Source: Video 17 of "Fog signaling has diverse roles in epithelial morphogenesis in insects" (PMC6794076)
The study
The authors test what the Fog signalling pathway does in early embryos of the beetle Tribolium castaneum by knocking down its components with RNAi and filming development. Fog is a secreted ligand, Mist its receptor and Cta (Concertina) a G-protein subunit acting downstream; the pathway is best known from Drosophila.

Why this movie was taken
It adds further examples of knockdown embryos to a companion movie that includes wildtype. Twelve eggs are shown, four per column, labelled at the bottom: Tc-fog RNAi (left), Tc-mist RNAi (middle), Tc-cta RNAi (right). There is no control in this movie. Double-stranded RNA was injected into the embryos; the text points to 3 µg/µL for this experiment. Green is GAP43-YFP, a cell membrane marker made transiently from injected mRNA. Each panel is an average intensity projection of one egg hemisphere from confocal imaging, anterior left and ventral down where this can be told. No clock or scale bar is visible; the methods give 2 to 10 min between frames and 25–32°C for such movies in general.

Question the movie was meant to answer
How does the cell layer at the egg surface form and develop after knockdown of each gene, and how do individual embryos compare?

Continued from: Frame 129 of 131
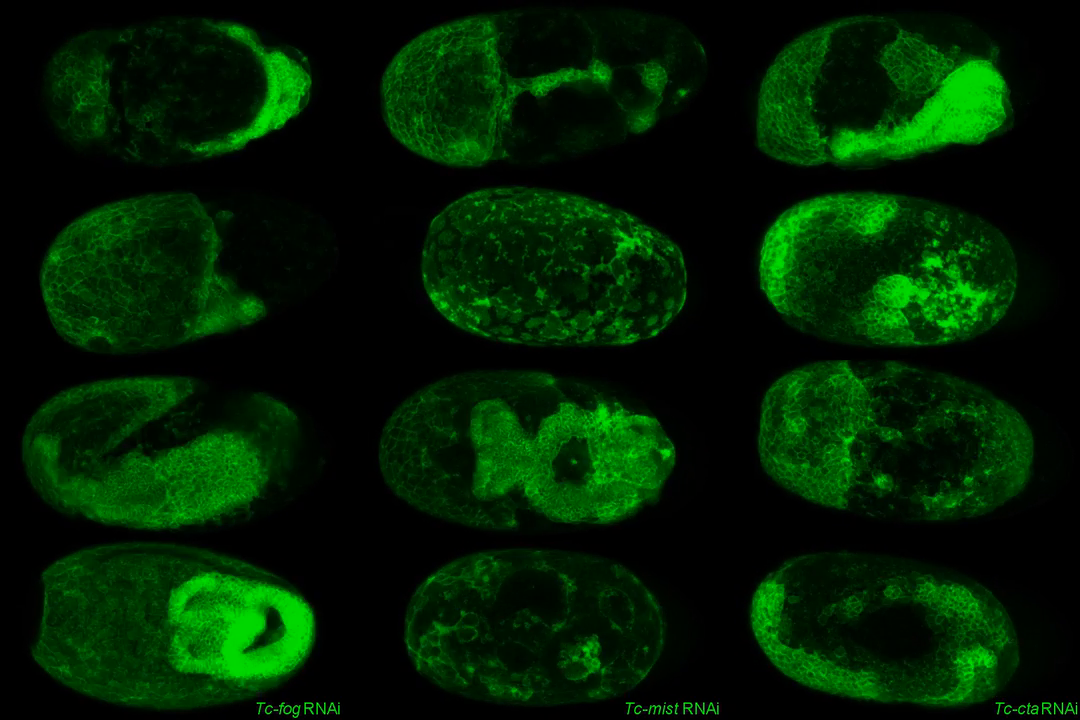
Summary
Tribolium nuclei multiply in a shared yolk-filled egg. Membrane then encloses them and seals beneath them, making a blastoderm that becomes serosa and germ rudiment. Each image is held for three frames, and one Tc-cta egg also appears in the clocked companion movie, which puts distinct images about 20 min apart and the whole movie at about 14 h.

At frame 1 only the upper two *Tc-fog* eggs had extensive membrane outlines. By frame 24 all twelve surfaces were partitioned, with gaps that opened and closed as units subdivided. From frames 42–60 cells cohered and pulled laterally, so many small gaps sealed or merged into discrete holes; a division wave crossed the third *Tc-mist* egg from both ends. Around frame 75 several embryos formed broad anterior cells, probably serosa, and a packed posterior rudiment. As rudiments condensed (frames 87–96), weak layers lost their posterior cover or fragmented. By frame 129 outcomes ranged from head-lobe-like and folded rudiments (third *Tc-mist*, fourth *Tc-fog*) to scattered cells (second and fourth *Tc-mist*). The third *Tc-mist* egg developed far despite an internal tear that shrank, then widened.

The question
Partly answered. Knockdown of *fog*, *mist* or *cta* did not prevent surface partitioning (frame 24), but layers in all three columns developed holes or lost continuity (frames 24, 75, 96). The wildtype companion embryo also shows early gaps at both poles and a small posterior hole, but seals them before it folds; what sets knockdown eggs apart is that holes persist, enlarge or spread. This shared outcome fits one pathway supporting blastoderm integrity, perhaps through basal closure, adhesion or anchoring. Individuals varied greatly within each column, from discrete holes to near-total break-up. Apical cell area relative to the egg at frames 52–61 also varied more than twofold, against a narrow range in two wildtype eggs, so some layers probably had fewer cells. Serosa-like and rudiment-like regions still formed, and some embryos folded (frame 129), though most lacked the clean posterior pit seen in wildtype. Without injection controls and age-matched wildtype, the movie cannot separate knockdown from injection damage, measure delay, rank the genes, or show basal closure.

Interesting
1. The second and fourth *Tc-mist* layers looked nearly closed at frame 75, then fragmented by about frame 96 without their units getting smaller first. Cell contacts or basal closure may fail when tension rises, rather than at a division. Fairly sure of the sequence, unsure of the cause. Test: image a nuclear marker with membranes in cross-section, and lower myosin tension after the layer closes.

2. Posterior cover was lost repeatedly, with the second *Tc-fog* sheet's free edge drawing anteriorly (frames 75–129), whereas wildtype seals its own posterior hole before condensing. Posterior closure may have to be finished before condensation and serosal tension begin. Moderately sure. Test: ablate posterior cells in wildtype before and after closure, and measure recoil after laser cuts in both genotypes.

3. The fourth *Tc-fog* egg sealed most of its posterior gaps, then formed lobes and a rimmed slit where the last gap lay (frames 96–129). Rudiment contraction may repair the sheet and drive folding with little Fog. Fairly sure of the recovery, less sure that the slit is amniotic folding rather than a hole with an inturned edge. Test: quantify residual *fog* transcript, repeat in a null mutant, and track cells with myosin and depth imaging.

